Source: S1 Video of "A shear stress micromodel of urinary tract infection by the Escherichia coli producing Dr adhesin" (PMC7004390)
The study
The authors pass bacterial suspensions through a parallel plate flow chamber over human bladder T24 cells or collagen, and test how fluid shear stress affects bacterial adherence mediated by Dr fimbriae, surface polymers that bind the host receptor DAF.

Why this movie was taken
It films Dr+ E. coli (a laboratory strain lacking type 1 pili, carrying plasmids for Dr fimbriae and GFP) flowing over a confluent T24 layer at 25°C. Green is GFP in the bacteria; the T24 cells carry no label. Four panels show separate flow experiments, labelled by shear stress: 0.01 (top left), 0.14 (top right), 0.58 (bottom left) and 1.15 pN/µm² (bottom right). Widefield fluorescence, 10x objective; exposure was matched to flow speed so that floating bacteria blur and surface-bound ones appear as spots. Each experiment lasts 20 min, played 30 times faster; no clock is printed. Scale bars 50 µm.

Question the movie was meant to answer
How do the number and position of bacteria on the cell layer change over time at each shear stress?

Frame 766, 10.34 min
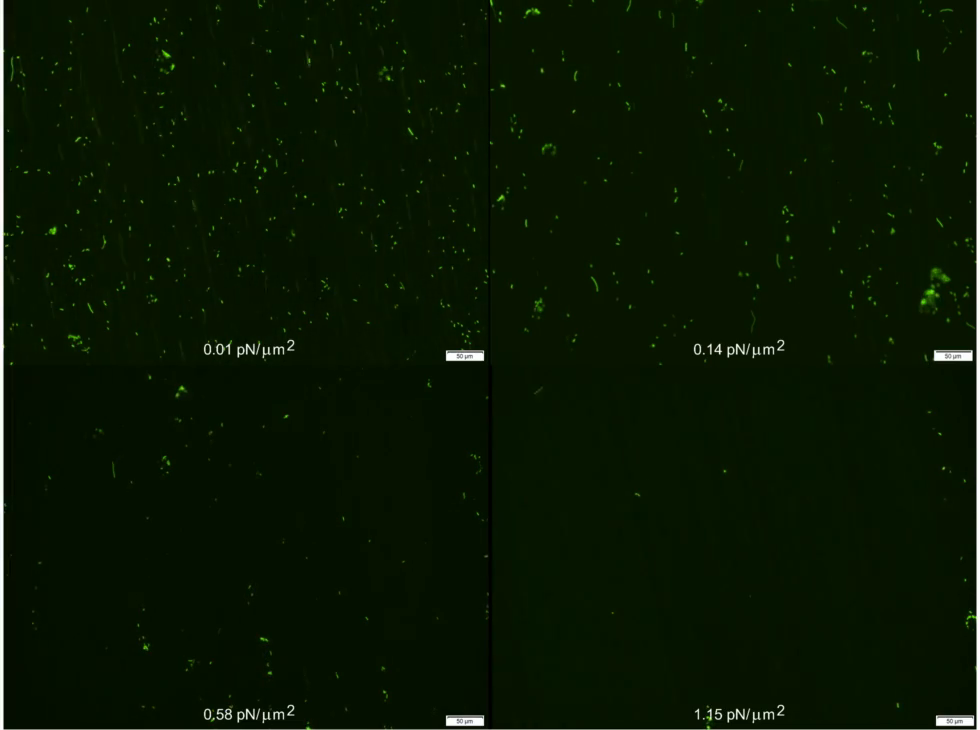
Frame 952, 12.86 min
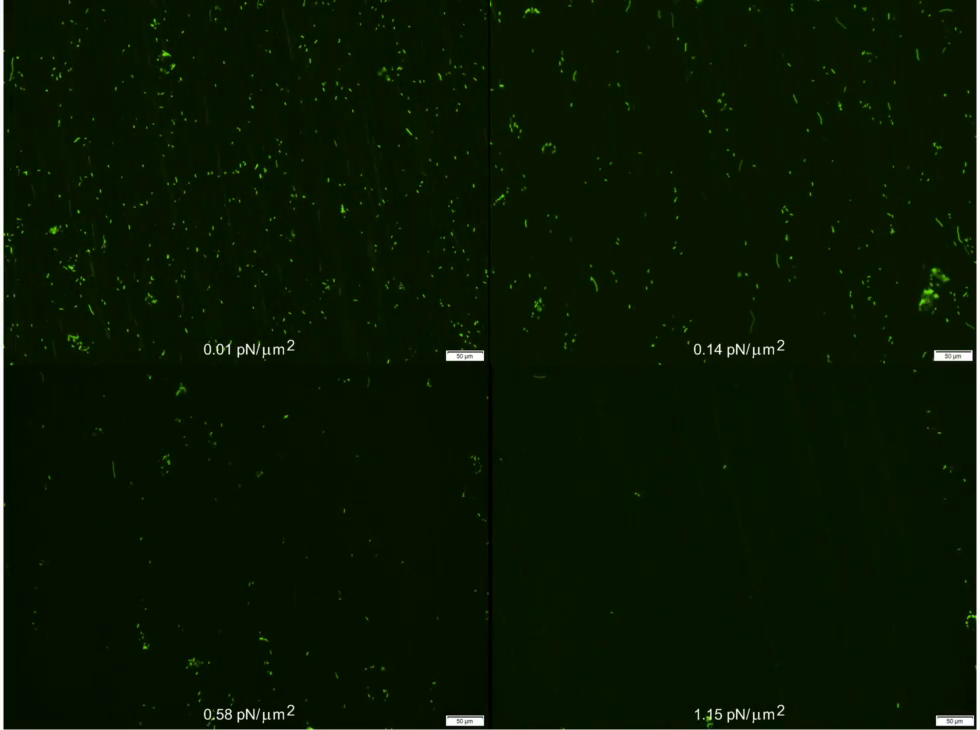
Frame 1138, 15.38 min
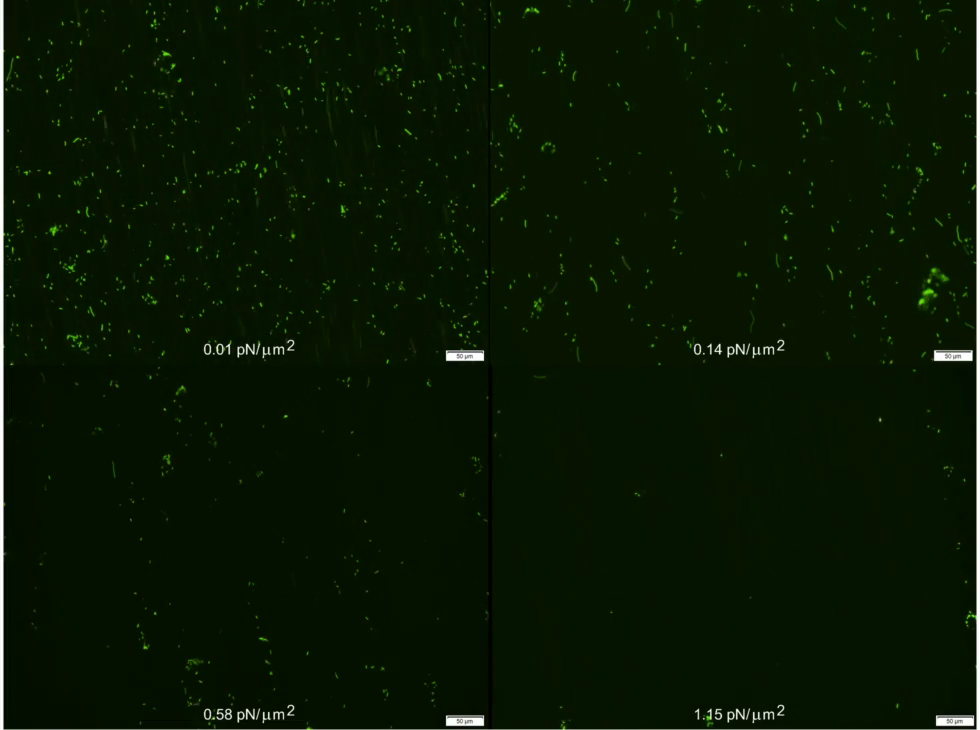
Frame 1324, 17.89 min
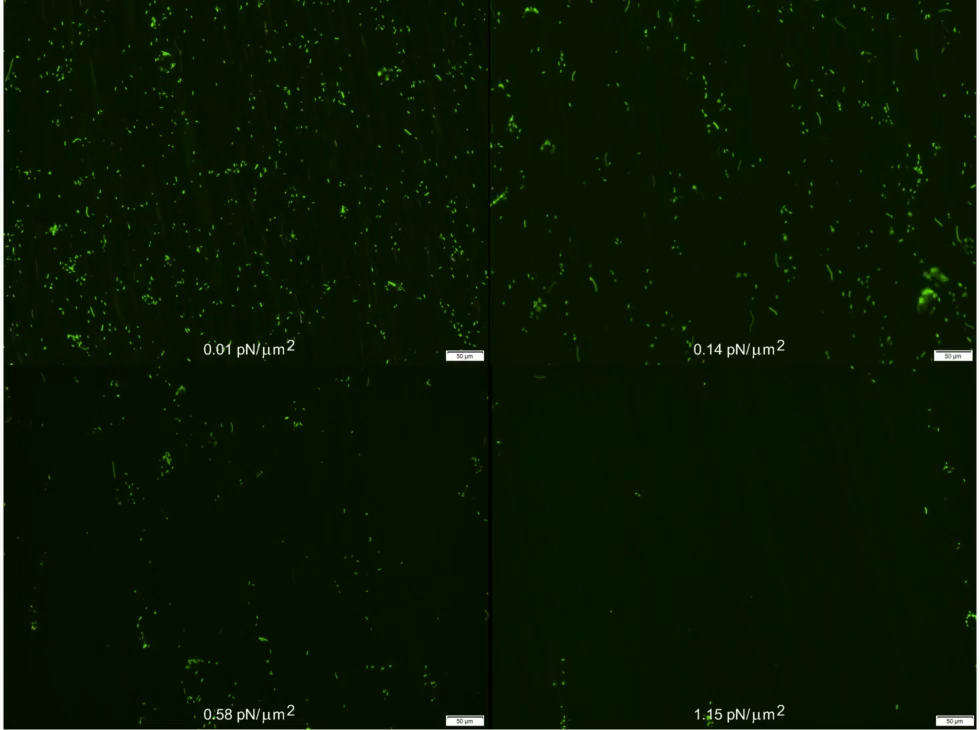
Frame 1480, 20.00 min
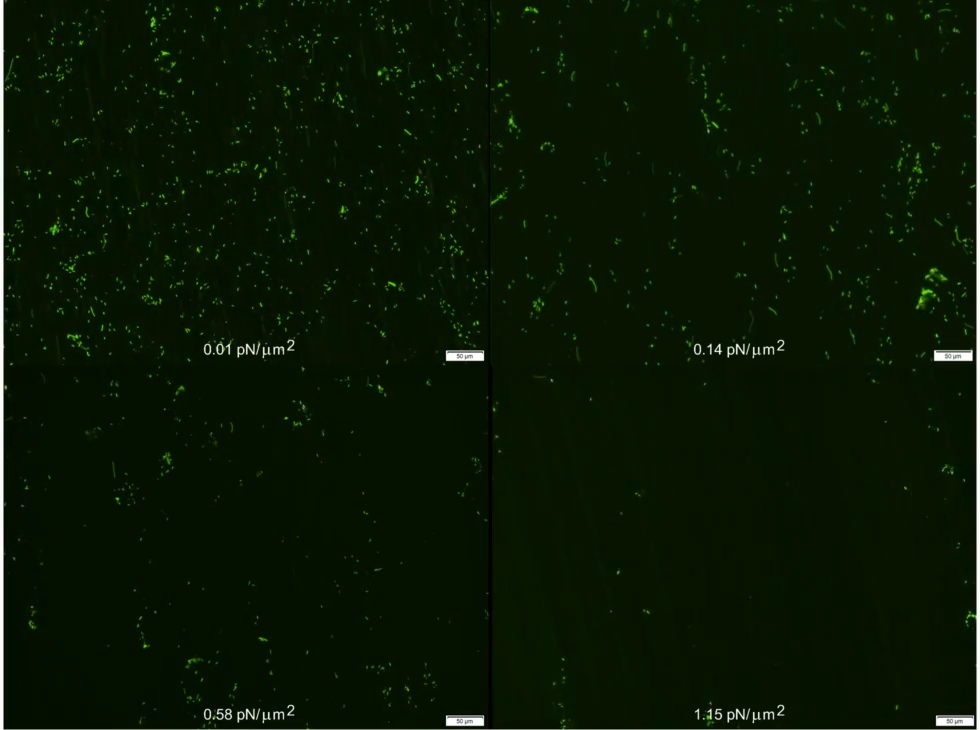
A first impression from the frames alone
A creeping bacterium appears to speed up as it grows into a clump, and a single cell stays anchored where the clump was lost. Seen: a lone bacterium bound since about 0.57 min moves only some tens of µm by 14.85 min. A doublet lies farther along the same streamline at 16.00 min and a bright clump roughly 60 µm beyond that at 16.57 min. By 17.13 min the clump is gone, but a dim single bacterium sits at almost the clump's last position and holds to the end. Rough contact-sheet positions give a few µm/min before joining and of order 100 µm/min just before loss. Inference: added drag raises the sliding speed of a body held by few breaking and re-forming bonds, and the clump sheds its best-anchored member. That would make a failing clump a way of placing colonisers downstream. Earlier notes describe the merger and loss but not the acceleration. That doublet and clump descend from the original creeping cell is inferred from the sparse frames.

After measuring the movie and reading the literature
Moving bacterial clump leaves one cell behind
In one event in one film, a bacterium creeping along bladder cells in fast flow sped up while still alone, later became part of a brightening clump that moved about as fast as lone bacteria until a last jump and loss, and one bacterium stayed where the clump was last seen.

This is one event (1 in four S1 panels). Its cause could not be tested: the host layer is unlabelled, rotation is not resolved, and no matched anti-DAF film shows creeping clumps.

At the highest shear stress one Dr+ bacterium lands near 0.4 min and creeps downstream at about 2 um/min for fourteen minutes. Kymograph and linked track run unbroken to the clump at frame 1222, so descent of the track is right, though not the identity of each cell.

The speed-up does not come with growth. Speed climbs from about 3 to 81 um/min between frames 1096 and 1150, while the object is one spot and its signal has fallen from about 1080 to 620; with no static-cell control for brightness, the fall is weak evidence, but there is no rise. A second spot appears at 1183, the leader briefly reaching 133 um/min; they rejoin at 1210. Only then does a clump form: signal rises 3.5-fold in 12 frames and half-maximum width reaches 7.8 um. Its speed is 86, 83, 54 and 131 um/min, overlapping lone spots. One last step is much faster (730 um/min) with no further signal, and the clump is gone at the next kept frame. In all four panels brightness barely relates to speed (rho 0.06-0.13). Size-dependent drag is thus not supported as the main cause; its role in the final detachment is untested.

The cell left behind is real. The site was empty at 1222, held the clump at 1225 and one dim cell at 1228, within 2 um of the clump centre. It slid for 20 s and then stayed. A chance landing is very unlikely. That it was the best-anchored member is untestable, and its sliding does not favour it.

The likely account is known biology: the paper plots irregular steps of single bacteria and shows detached bladder cells rolling, collecting and depositing bacteria at this stress. Against a direct match, this clump is 8 um rather than 20-30 um, shows no ring, and gained bacteria about twice as fast as the paper's obstacle model would allow (scaled). A bacterial aggregate or a host-cell fragment both fit. S. aureus structures that roll and shed cells are also described.

A moving clump lost at 0.14 left no new cell, so 1 of 2 such losses did.

By eye, Fig 7E is the final state of this panel, offered as the control without rolling cells; its flow arrow opposes the motion in the movie (34 of 35 tracks move up). What remains new is one small instance of a known kind.

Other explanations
1. Drag rises with size, so the clump accelerates (first reader). FOR: the last two steps (131, 730 um/min) are at near-maximum size, and pooled rho is slightly positive (0.06-0.13). AGAINST: the main speed-up (3 to 81 um/min) precedes clumping with falling signal; over 1210-1219 speed does not rise (86, 83, 54) while signal nearly triples; signal is flat across the final jump, which may simply be detachment. About 0.1 as the main cause; a size effect on the final detachment is untested.
2. Clump arrived ready-made from upstream. AGAINST: unbroken track and stepwise brightening. Under 0.05. The second spot at 1183 may well be a new landing, as total signal about doubled there.
3. The left cell landed separately. AGAINST: position and timing. Under 0.05.
4. Best-anchored member, or the original creeper, left behind. Not testable: identity is lost at 1210. The left cell (about 300-425 units) is dimmer than the original (about 740) and slid for 20 s before stopping, which does not favour prior firm anchoring.
5. Focus change or compression mimics growth. Single-spot signal does wobble (546 to 875 within 1150-1180), but a 3.5-fold rise with widening exceeds that. About 0.07.
6. Bacteria already on a host cell turn into focus. Would explain the too-fast gain; about 0.2, overlaps the best explanation.

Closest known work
Nearest, opened: PMC7004390 (source). Same: a body moving on the layer at 1.15, collecting and depositing bacteria, at similar speed. Different: 20-30 um host cells on overgrown layers leaving long stripes, against a 7.8 um clump of unknown core on the confluent control leaving one cell.
PMC6637047 (opened, keyword passages): S. aureus structures at 0.45 dyn/cm2 'tended to shed cells and roll downstream'; grown biofilm, other species, bare channel.
PMC10117878 (opened, keyword passages): single UPEC roll, bind and detach on kidney cells at up to 30 um/s; no clump deposition in the passages read.
PMC1082509 (Rupp 2005, rolling migration): not available, known only from its citation.
Left as new: only one small-scale instance, on a layer described as free of rolling cells.

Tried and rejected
Size-speed rank correlation in four panels: no useful relation. The tracker recovers the visible creep and clump, but loses objects moving over 10 px per step, so fast slides (including the clump's own last jump) are missed. Search for vanishing clumps: no second full event. Reference photometry in a check failed because nothing exceeded threshold at the chosen positions, so there is no static-cell control for the signal fall at 1100; single-spot signal changes are treated as weak evidence. Automatic S11 tracking jumped between objects and is not used. Thresholded clump diameter (about 12 um) was inflated by brightness; half-max 7.8 um is used. Only every third frame was available, so the moment of deposition itself is not resolved.

